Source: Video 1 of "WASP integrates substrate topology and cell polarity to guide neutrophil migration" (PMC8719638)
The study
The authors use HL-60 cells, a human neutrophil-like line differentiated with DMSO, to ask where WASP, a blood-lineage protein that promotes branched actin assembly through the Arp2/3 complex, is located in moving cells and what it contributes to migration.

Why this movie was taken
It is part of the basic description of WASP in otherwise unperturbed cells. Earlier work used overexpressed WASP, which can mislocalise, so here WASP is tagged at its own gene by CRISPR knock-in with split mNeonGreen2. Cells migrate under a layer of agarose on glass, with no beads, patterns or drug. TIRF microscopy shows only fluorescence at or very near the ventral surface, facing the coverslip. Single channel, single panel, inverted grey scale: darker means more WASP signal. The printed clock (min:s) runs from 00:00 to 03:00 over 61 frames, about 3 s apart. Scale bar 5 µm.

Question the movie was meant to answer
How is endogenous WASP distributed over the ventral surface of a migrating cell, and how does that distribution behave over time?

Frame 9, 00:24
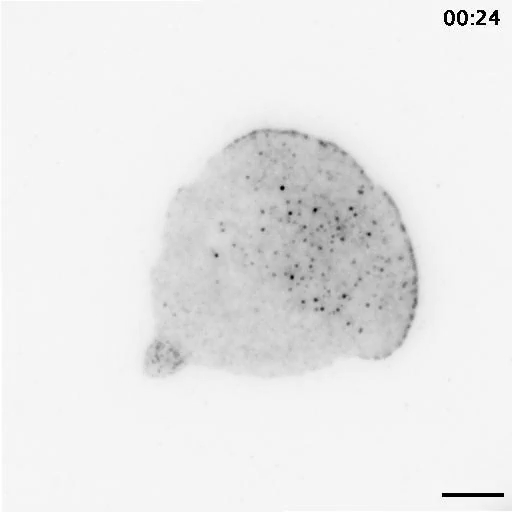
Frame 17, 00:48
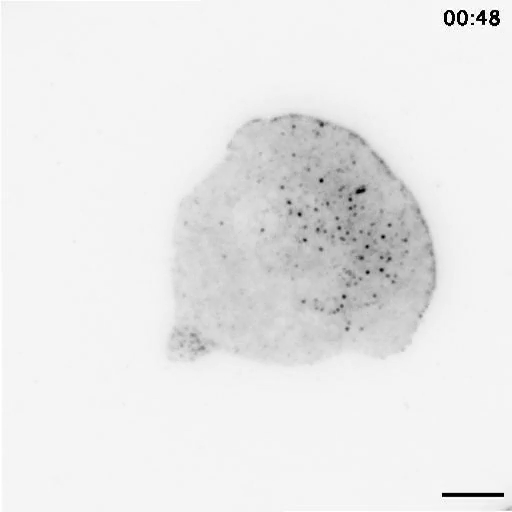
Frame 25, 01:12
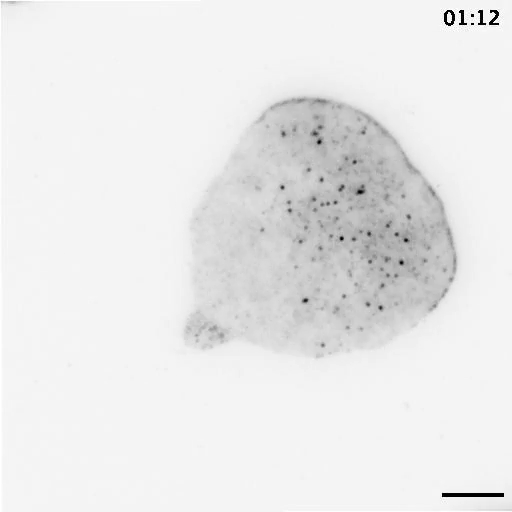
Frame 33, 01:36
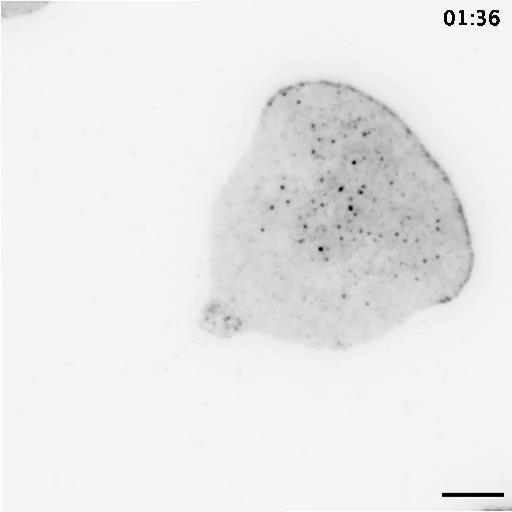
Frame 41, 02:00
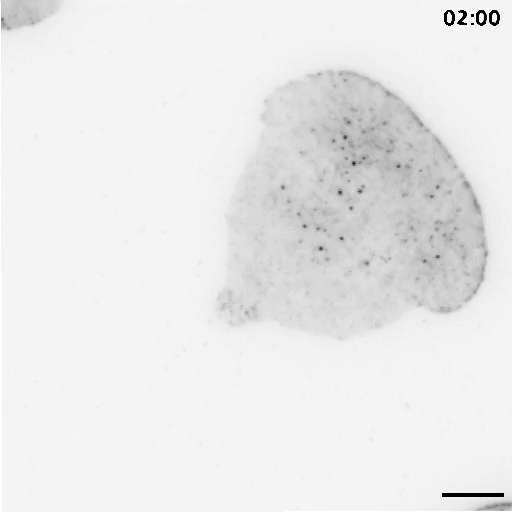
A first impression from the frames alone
A curved row of puncta dissolves and partly returns at the same positions. An arc of small puncta borders a pale area at 00:39-00:51. Note 3 records its loss by about 00:57. At about 01:15-01:21 an arc is visible again at nearly the same place, with at least two or three members matching within roughly 0.3 µm. One matching position is also occupied at 01:36 and flashes again at 02:24, so it is apparently the far-rear punctum of note 6. A whole arrangement returning suggests fixed addresses, such as a curved surface feature, the rim of a contact zone or an adhesion ring, rather than random assembly.

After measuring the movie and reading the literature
A row of WASP dots flickers in place
In one neutrophil-like cell crawling over glass, a curved row of WASP dots brightens and dims for about 90 seconds without moving relative to the glass, and 3 of its 8 dots go dark and light up again in place; what fixes the positions is untested.

What could not be shown comes first. No movie images the glass, the membrane or integrin at these sites, so their cause is untested, and relighting after darkness failed to repeat in the one other unperturbed cell where it was tested (0 of 111 looks).

WASP helps a neutrophil build branched actin where the substrate dents its membrane. The reader saw a curved row of WASP dots vanish and partly return, and proposed fixed addresses on the glass.

The row is there and its positions are fixed. Eight sites lie on an arc about 2.3 um across near the right rear of the punctate zone. Images averaged over frames 14-17 and 23-28 agree best at zero shift (r 0.81, against at most 0.38 elsewhere). A whole arrangement dissolving is too strong: at least three sites stay lit through the reported loss, and five of eight are still lit at frame 28. What changes is brightness. Three of eight go dark for two or more frames and light up again in place, including the far-rear dot, dark at frames 44-45 and bright at 49.

Across this cell, 17% of dots have a dot at the same place a minute later, against 1.2% at shifted places, and dark sites relight two to three times more often than shifted places, though looks at one site are counted repeatedly. Fixed positions over 10-20 s repeat in V2 and V3 without EDTA, but V2 has no recurrence at 60 s (0 of 79). In the one EDTA cell, where integrin adhesion is blocked, recurrence at 3 s is 11% against 75% in the untreated cell, still above its shifted control.

The best reading is adhesion-dependent sites fixed to the substrate, with fluctuating WASP. Local diffuse WASP rises and falls with the arc, but a change in membrane-glass distance would look the same, and the rest of the zone does not follow. The curved shape hardly supports a surface feature: row-like chains exceed jittered dots at p 0.10 and 0.05 in two windows and not in the third.

The paper states that puncta are stationary and integrin-dependent, its kymograph of this movie shows broken level streaks, and WASP returns to a bead after repolarisation. In dendritic cells, podosome cores return to sites in a lasting integrin array. What is left as new is modest: a count of flicker and relighting at native sites in one cell. A second cell crossing the same glass, with integrin and reflection imaging, would decide between a glass feature and a cell-made site.

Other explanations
1. Curved surface feature on the glass (scratch, fibre, debris): about 0.3. For: WASP lights up on beads and collagen fibres; dots line up where beads lie in a row in V4 (by eye). Against: arc shape only borderline non-random and absent from the chain search in frames 23-29; no image of the glass, no second cell crosses it.
2. Rim of a contact zone or adhesion ring: about 0.1. For: pale area inside the arc; brightness covaries with local background. Against: the two halves correlate weakly (rho 0.29, p 0.15) and the dots stay put while the surrounding zone and edge move on.
3. Focus or membrane-glass distance: about 0.15 as the cause of the shared dimming near frame 12. For: diffuse signal falls too (right half 98 to 12, inside median 69 to 47, frames 9-12). Against, for the later gap: (330,313) is dark at frames 19-21 while (322,309) and (338,309) are lit.
4. Chance reuse: below 0.03 for the arc match; not excluded for any single relighting.
5. Compression or pixel grid: below 0.05. A codec can hold a dot but does not erase and redraw it in place; positions show only weak periodicity (R at most 0.05, though above its 0.008 noise level); no duplicated frames.

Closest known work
Nearest outside paper: PMC4179490 (opened in passages). In dendritic cells a long-lived beta2 integrin array hosts repeated podosome cores; 17+/-3% of sites host the return of an actin core. Same: a persistent adhesion address refilled by actin machinery. Differs: podosomes, another cell, 50 s image intervals. The 17% here at 60 s is a different measure, so the match is coincidental.
PMC8719638 (source, opened): same movie, stationary integrin-dependent puncta, WASP return to a bead after repolarisation. Differs: flicker at native sites not quantified.
PMC5762918 (opened in passages): rhythmic N-WASP/F-BAR/Cdc42 waves in immune cells with membrane-shape feedback and delayed actin inhibition; could explain flicker, but concerns travelling waves.
PMC12864879 (abstract only): Cdc42/FBP17/N-WASP clustering at set curvature sites, reconstituted. PMC10499897 and PMC4355629 (abstracts only): curvature sensing at obstacles; WASP actin foci in T cells.
Left as new: a count of in-place flicker and relighting at native WASP sites in one neutrophil-like cell.

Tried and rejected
Pixel-grid or codec locking and duplicated frames rejected. Drift: background registration stays within 0.8 px, on weak correlations of 0.31-0.55. First chain search gave p=1.0 in all five windows but missed the arc itself, so it was discarded; the relaxed one gave p 0.10, 0.05 and 1.0. Arc against the rest of the punctate zone: rho 0.18, p 0.39, so no whole-zone pulse is shown. Dark-gap test: V3 -EDTA 0 of 111, 88 and 61; V3 +EDTA 18-21% against shifted 11-19%, uninformative. V2 recurrence reaches 0% at 60 s. The V4 bead list fell mostly on beads off the cell and was not used. Not run: integrin or membrane imaging, reflection, a second cell over the same glass; these data do not exist here.

